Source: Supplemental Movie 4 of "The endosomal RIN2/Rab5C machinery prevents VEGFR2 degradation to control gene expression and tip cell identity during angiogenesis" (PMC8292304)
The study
The authors test what the early endosomal GTPase Rab5C and its activator RIN2 do in blood vessel sprouting, using cultured human endothelial cells and living zebrafish embryos.

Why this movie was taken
It films intersegmental vessel (ISV) sprouts in a Tg(fli1a:lifeact-EGFP) embryo injected at the one-cell stage with a rab5c ATG morpholino, which blocks translation of Rab5c. A companion movie shows a control-morpholino embryo. LifeAct-EGFP labels the actin cytoskeleton in the vasculature and is shown in white on black. Single panel, confocal time-lapse, rendered from z-stacks. Filming started at 28 hours post-fertilization, with one image every 6 min for about 1 h (10 frames; the small clock at bottom right appears to run from 0:00:00 to 0:54:00). The scale bar at bottom left is tiny and appears to read 7 µm.

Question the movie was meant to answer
What do the filopodia and the sprouts look like, and how do they behave over about an hour, in an embryo injected with the rab5c morpholino?

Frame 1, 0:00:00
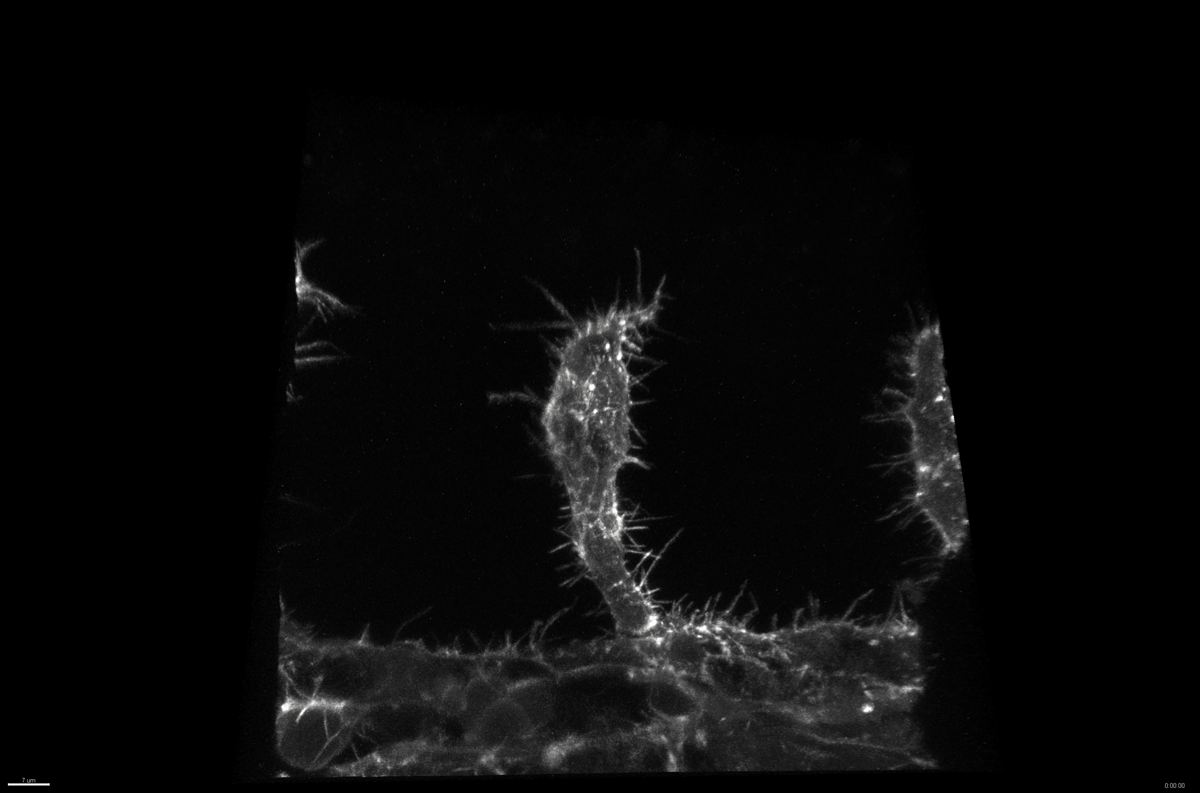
Endothelial cells of the dorsal aorta are building an intersegmental vessel, which normally climbs between the somites and joins its neighbours along the back to form the dorsal longitudinal vessel. In such sprouts a tip cell leads, guided by VEGF and repulsive cues, while stalk cells follow and later open a lumen. Filopodia, thin protrusions of bundled actin, help the tip cell sense and adhere to its surroundings. Rab5C controls delivery of internalised membrane proteins to early endosomes, so knocking it down could alter the trafficking of guidance receptors, integrins or junctional cadherins, and with it protrusion and migration.

At the start, the central sprout stands about 50 µm above the aorta with a free leading end. Its neighbours are only partly in view: the probably anterior one shows just filopodia, the posterior one a flank. LifeAct shows a broad, blunt upper cell body with bright actin foci, a narrower stalk, and a strong actin accumulation at the stalk's root, possibly a junction. Filopodia line both flanks down to the base and project from the aorta's dorsal wall, so the knockdown cells can still build them. In the control embryo, the comparable sprout instead tapers into a slender leading process carrying long dorsal filopodia, although that is one sprout against one.

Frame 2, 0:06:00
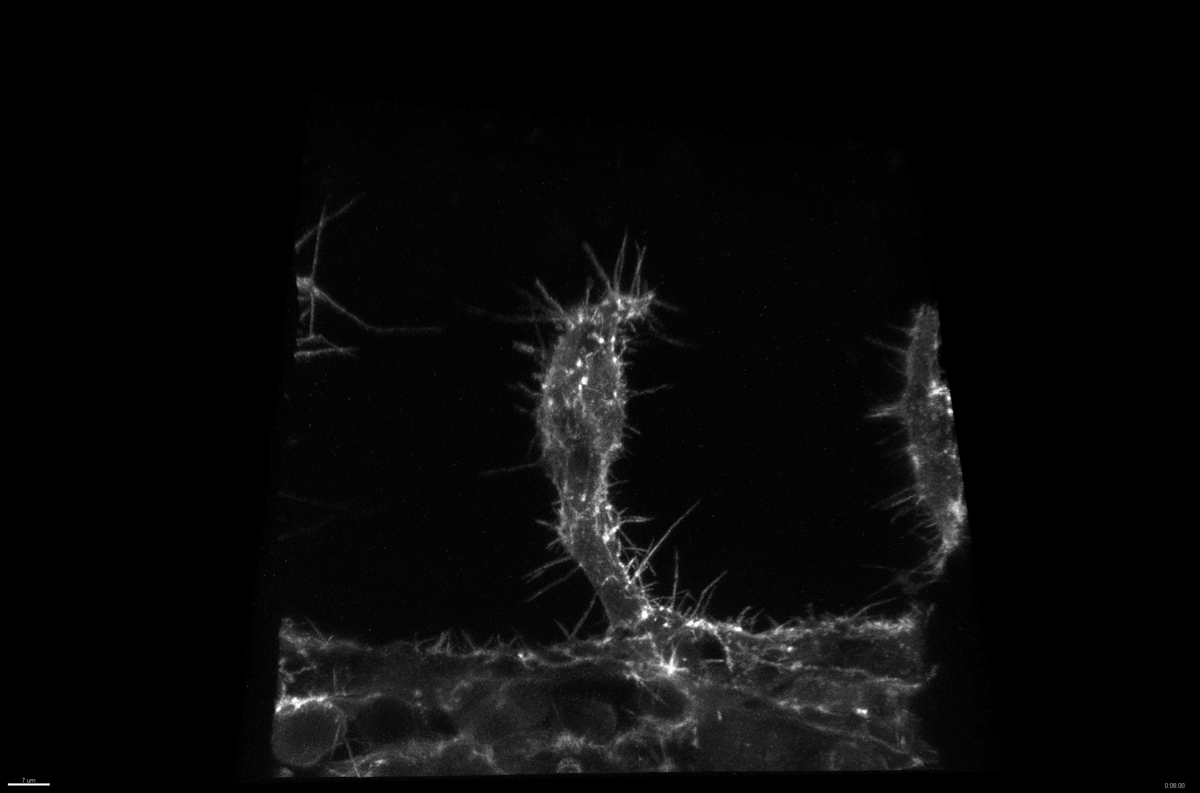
Filopodia are turning over within minutes while the sprout body holds its shape and shows no clear advance, so the knockdown cells can still extend protrusions as well as maintain them. At the tip, the earlier arrangement has given way to a fan of filopodia, several pointing dorsally. A long filopodium at the stalk base has lengthened from about 12 to 17 µm, and new ones have risen from the adjacent aortic wall. The anterior neighbour has sent one roughly 24 µm toward the central sprout without reaching it. Such growth normally reflects actin assembly at filopodial tips outpacing rearward flow, with bundling keeping the shafts straight.

In the aortic wall beneath the sprout, the endothelium has assembled an intense, star-shaped actin focus that was not there six minutes ago. It could be a remodelling junction or a local burst of assembly. Foci in the upper cell body have also rearranged, so they are probably dynamic patches, perhaps cortical or endocytic actin. The accumulation at the stalk root now looks like smaller spots, which weakens the idea of a single stable junction there. Filopodia along the flanks might mean poorly restricted protrusion, but the control sprout also bears short ones along its stalk.

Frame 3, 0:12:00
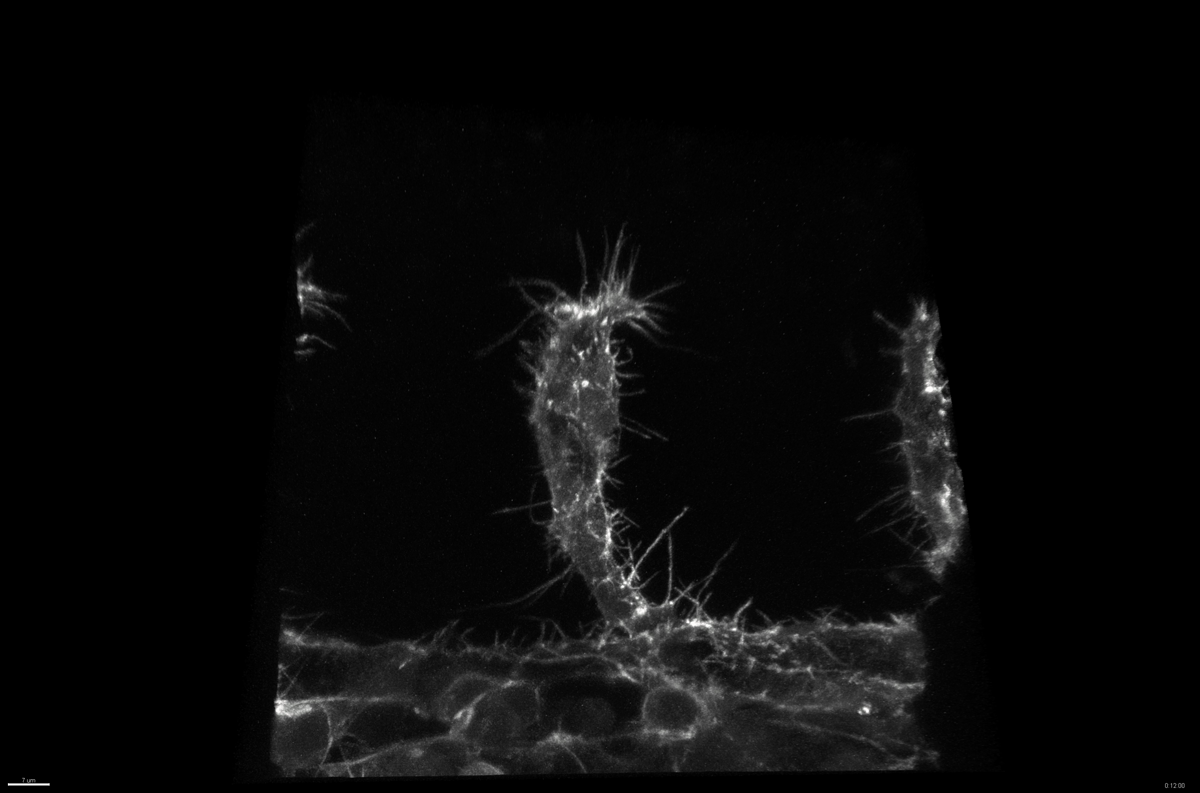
The tip cell is concentrating its actin at its leading edge. LifeAct now forms an almost continuous bright band across the dorsal end, and a denser fan of filopodia springs from it dorsally and to both sides, while the foci in the cell body behind have thinned out. This probably reflects local Cdc42/Rac-driven assembly, so front polarity is at least partly preserved in the knockdown. The tip has broadened, but its body has not clearly advanced.

Filopodial lifetimes differ along the vessel. The anterior neighbour's long filopodium has withdrawn without making contact, whereas the long one at the stalk base persists at similar length. The upright one beside it has lengthened by about a quarter, and one on the adjoining aortic wall has grown further. Persisting filopodia may be stabilised by matrix adhesion, perhaps through integrins, whose recycling Rab5C could affect. On the stalk's opposite flank another has lengthened. The star-shaped actin focus in the aortic wall has gone, so it was probably a transient assembly rather than a stable junction.

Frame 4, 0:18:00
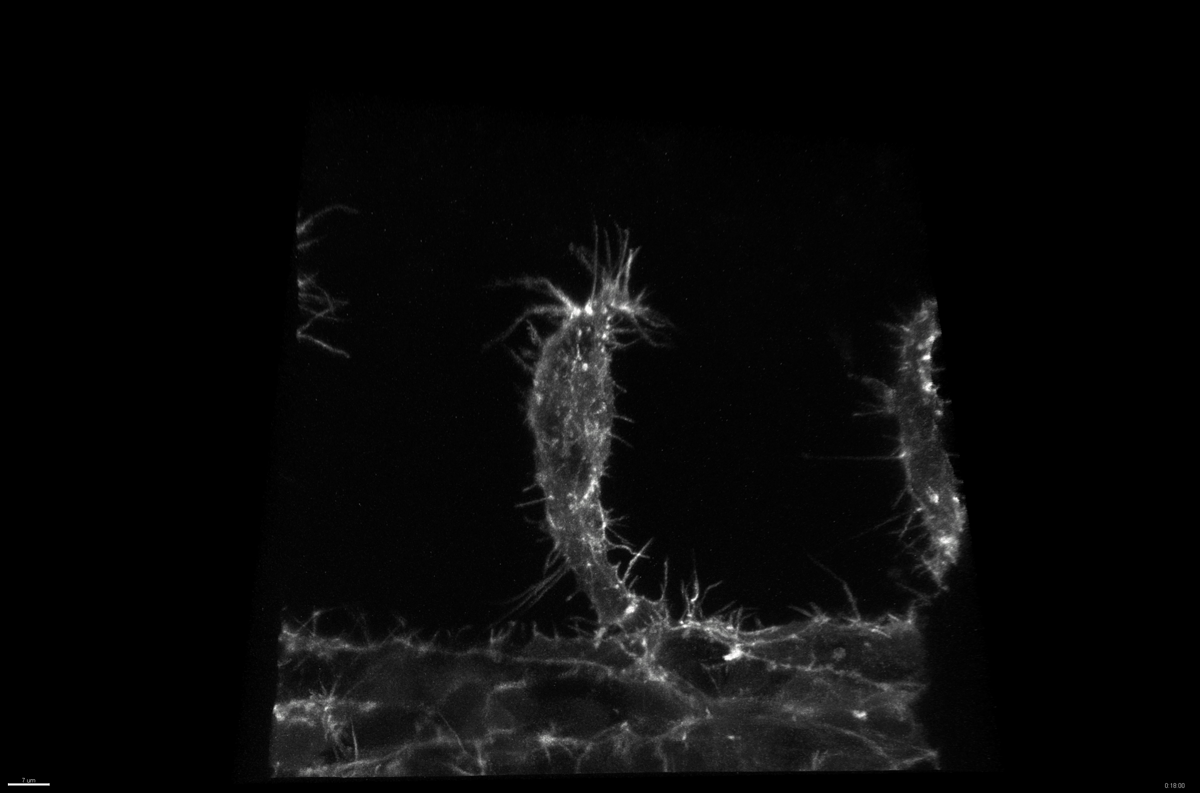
The stalk-base filopodia are now retracting while other parts of the vessels send out new ones, so protrusion in the knockdown cells is being redistributed rather than shut down. The long stalk-base filopodium has lost roughly half its length and the upright one beside it is shorter, so any adhesion stabilising them was short-lived, which weakens my earlier suggestion. Meanwhile, the neighbour on the posterior side has extended a long, straight filopodium, about 16 µm, toward the central sprout without contact, and the aorta has raised a kinked one farther along its dorsal wall. The kink may mean local attachment or buckling under load.

At the tip, the actin band has condensed into brighter spots, and the filopodia now form dorsal and lateral clusters. The front remains active, but its body has not clearly advanced. In the aortic wall, a strong actin focus has appeared where thin actin lines converge, possibly a remodelling cell junction, although LifeAct alone cannot identify it.

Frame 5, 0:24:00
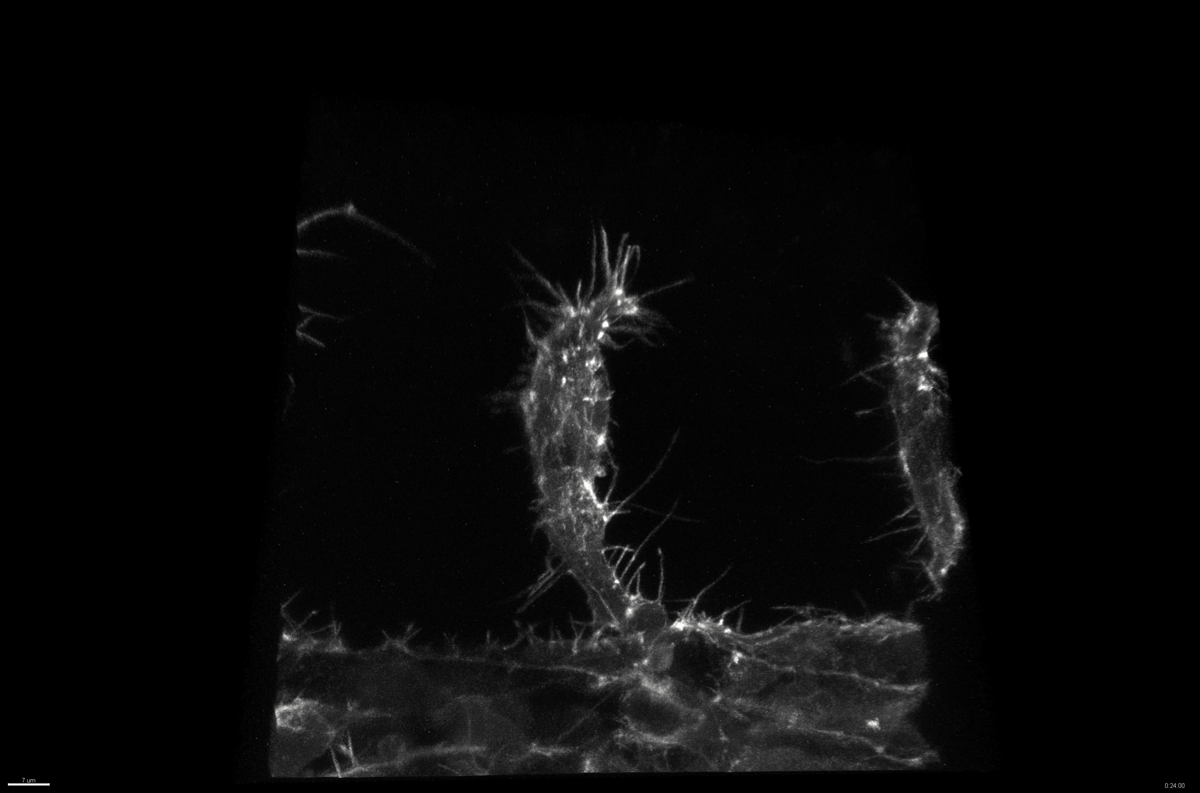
The stalk has become the most active site of protrusion. Its flank has sent out long, slender filopodia from beside a bright actin ridge midway up, and a comb of finer ones below. The longest now spans roughly 20 µm where only short ones stood six minutes ago, a net growth of about 2.5 to 3.5 µm per minute. Filopodial actin in normal tip cells elongates at a similar 3.3 µm per minute (PMC11841990), so extension speed looks intact in these knockdown cells. Formins or Ena/VASP probably drive it. Filopodia on the opposite flank have shortened.

At the stalk base, the endothelium now shows a smooth, rounded bulge with a thin actin rim, and a second rounded profile lies just inside the aorta. These could be blebs pushed out where the cortex weakened, or part of a remodelling cell; LifeAct cannot tell which.

The tip has rearranged its fan without clear advance, and foci have returned to the cell body behind it, so the earlier concentration of actin at the front was transient. The aortic focus has shrunk while its thin lines persist, suggesting that the lines are junctions and the focus a passing assembly.

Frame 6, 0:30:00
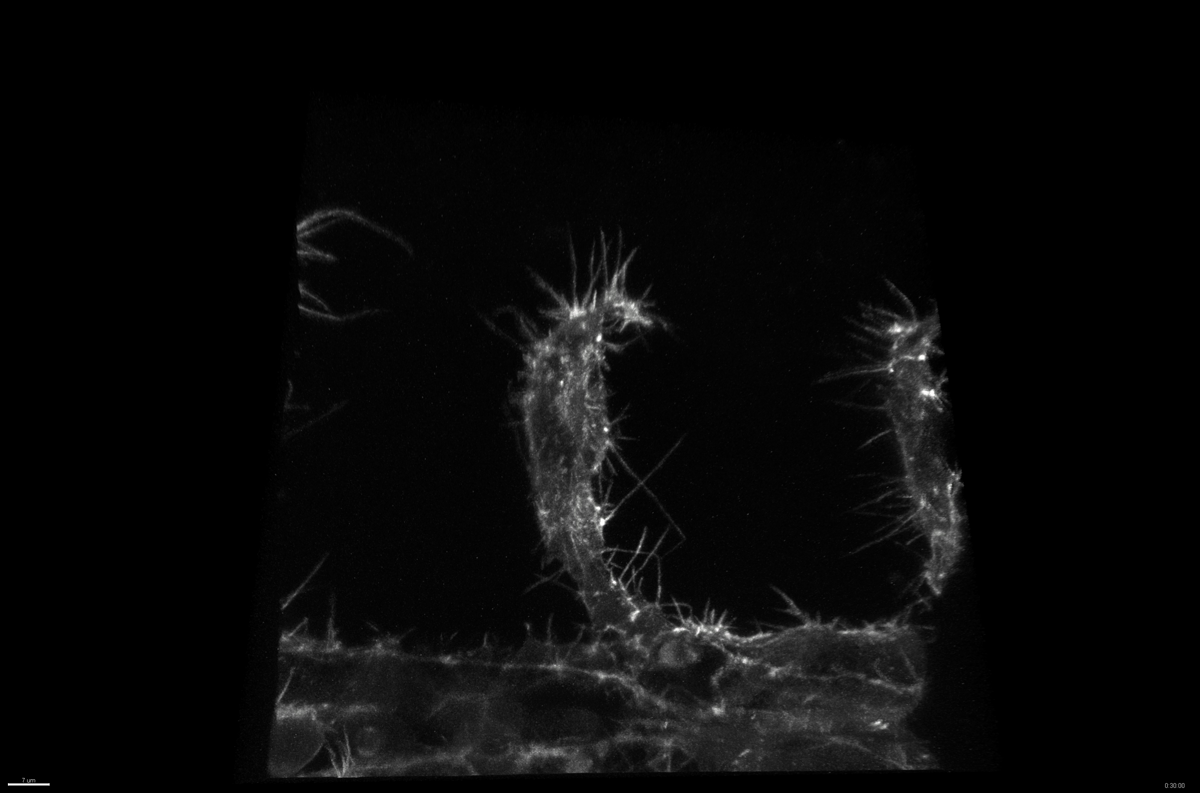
The stalk is now keeping some long filopodia while adding others. The longest from the mid-stalk ridge has straightened but stays at roughly 20 µm, and the ridge has shrunk to a spot at its root. Fast elongation has therefore given way to a plateau, probably with assembly balancing rearward flow. A second filopodium of similar length now crosses it from higher up and bends sharply at its far end, near where an arched stalk filopodium meets an upright one from the base. These filopodia may touch or snag, although the projection could overlay different depths.

The bulge at the base is less round but has not disappeared: a smooth, actin-poor patch still lies between stalk and aorta, edged by thin actin lines. That argues against a brief bleb and fits part of a cell outlined by its junctions or cortex. The rounded profile inside the aorta has enlarged and shifted away from the stalk, possibly a cell body or nucleus.

The posterior neighbour has replaced its single long filopodium with many shorter ones. The central tip's fan is splayed and its body foci have faded again, still without clear advance.

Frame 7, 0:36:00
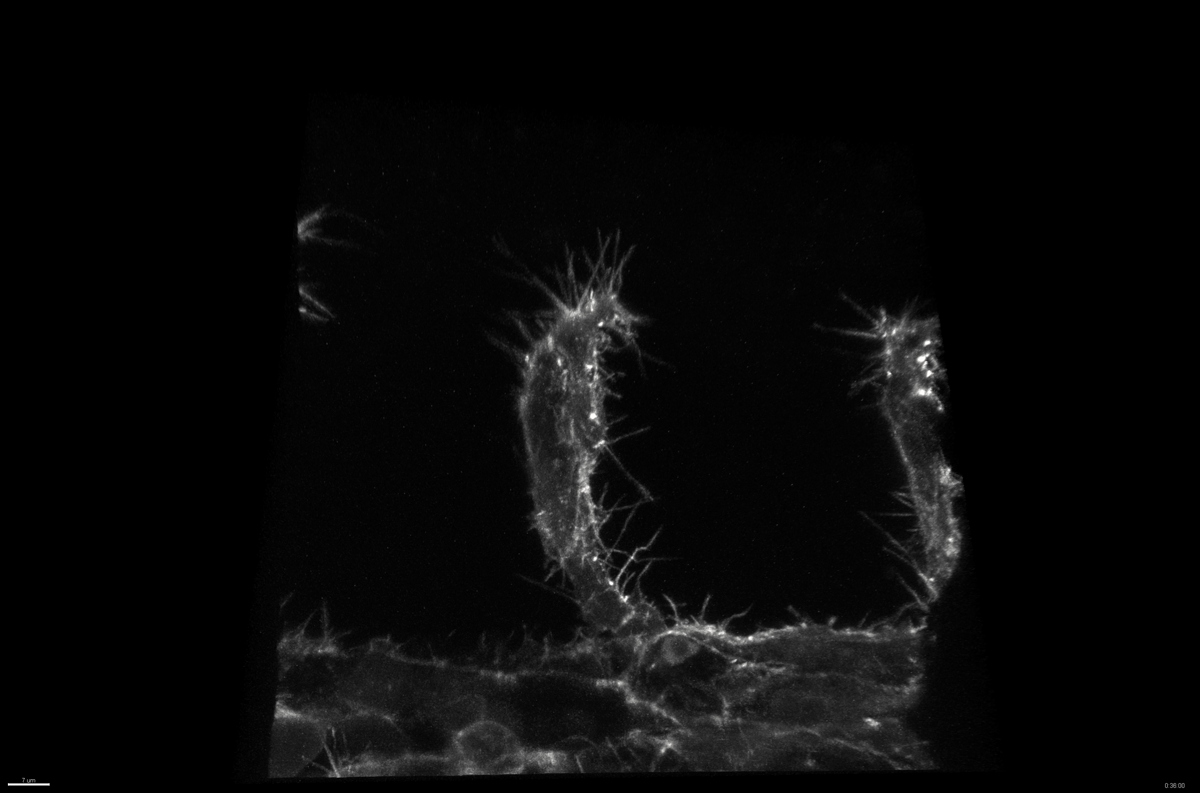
The stalk is dismantling its longest filopodia, so the plateau I described ended in retraction rather than stable attachment. The one rooted at the mid-stalk ridge is gone and the one crossing it has lost about 40% of its length. If the bar reads 7 µm, net loss was roughly 1.5 to over 3 µm per minute, so these knockdown cells can clear protrusions about as fast as they build them. Rearward flow probably now outpaces tip assembly, though collapse could also explain the complete loss. Shorter, kinked filopodia persist near the stalk base, and the aortic wall beside it has replaced its fine comb with fewer, longer ones.

The neighbouring sprout has lost most mid-flank filopodia but keeps groups at its tip and lower stalk, and bright actin foci have gathered in its upper body. In the central sprout, foci line the flank facing that neighbour. Its tip fan remains, including a long lateral filopodium, still without clear advance, so vigorous protrusion is not producing visible migration over these minutes.

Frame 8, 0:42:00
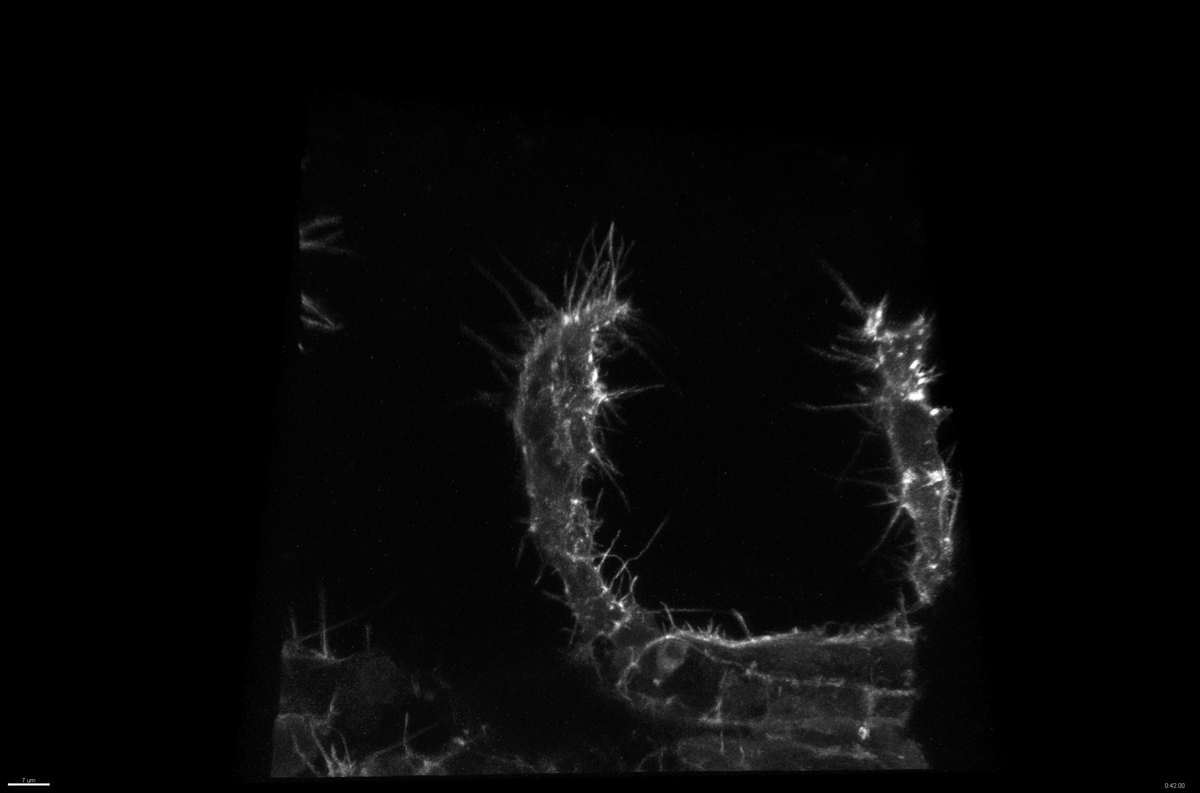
The neighbouring sprout has reopened protrusion along its middle flank, which it had largely cleared six minutes earlier, so losing filopodia did not silence that membrane for long. It now extends several, one about 15 µm toward the central sprout if the bar reads 7 µm, again without contact. New actin accumulations sit at mid-body and at its tip, possibly patches that supply filopodia or junction fragments.

The central tip cell has gathered its dorsal filopodia into a longer, closely aligned tuft and extended others sideways, but its body still shows no clear advance. On the flank facing the neighbour, a radiating cluster has arisen from a strong actin focus. At the stalk base, the kinked filopodium has survived and lengthened slightly. Beside it, a long filopodium now runs along the aortic wall and appears to meet an upright one, although depth overlap could mimic contact.

Part of the aorta beside the stalk has vanished abruptly, probably by leaving the imaged depth rather than losing actin.

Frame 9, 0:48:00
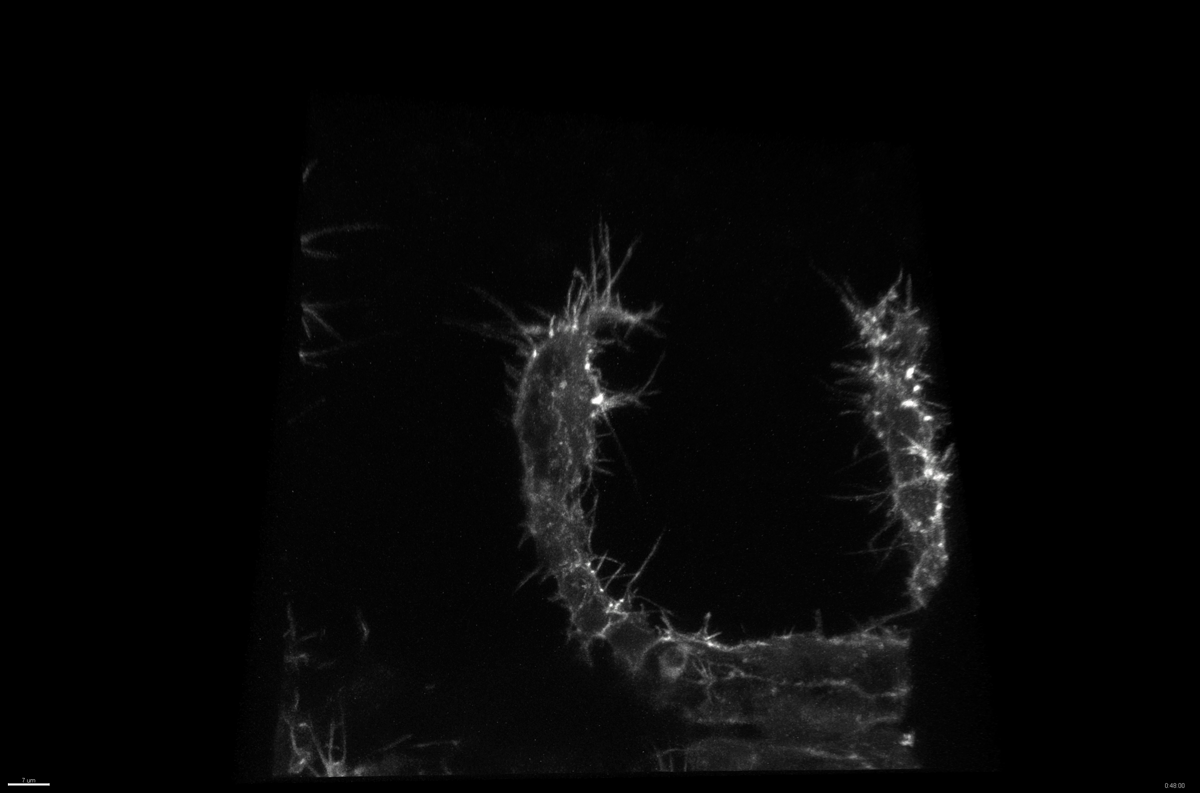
The central sprout is gathering its protrusions on the side facing its neighbour into thicker arms. At the tip, the short spur has grown into a broad arm with a splayed end, roughly 9 µm long if the bar reads 7 µm. Below it, the radiating cluster has consolidated into a brush rooted at one intense actin focus. Filopodia are probably coalescing around a shared base, perhaps with Arp2/3-built branched actin between them, although overlapping filopodia could look similar. The dorsal tuft has splayed again, and the cell body has not clearly advanced.

The neighbouring sprout has withdrawn its longest mid-flank filopodium and extended others lower down. Its mid-body actin patches now form a brighter network with a line across the vessel, more suggestive of a remodelling junction than a filopodial supply site.

At the stalk base, the filopodium along the aorta has shortened and the kinked one has straightened, so the apparent contact was not stable. Further loss of aortic signal beside the stalk fits the depth shift, leaving the vanished transverse lines hard to interpret.

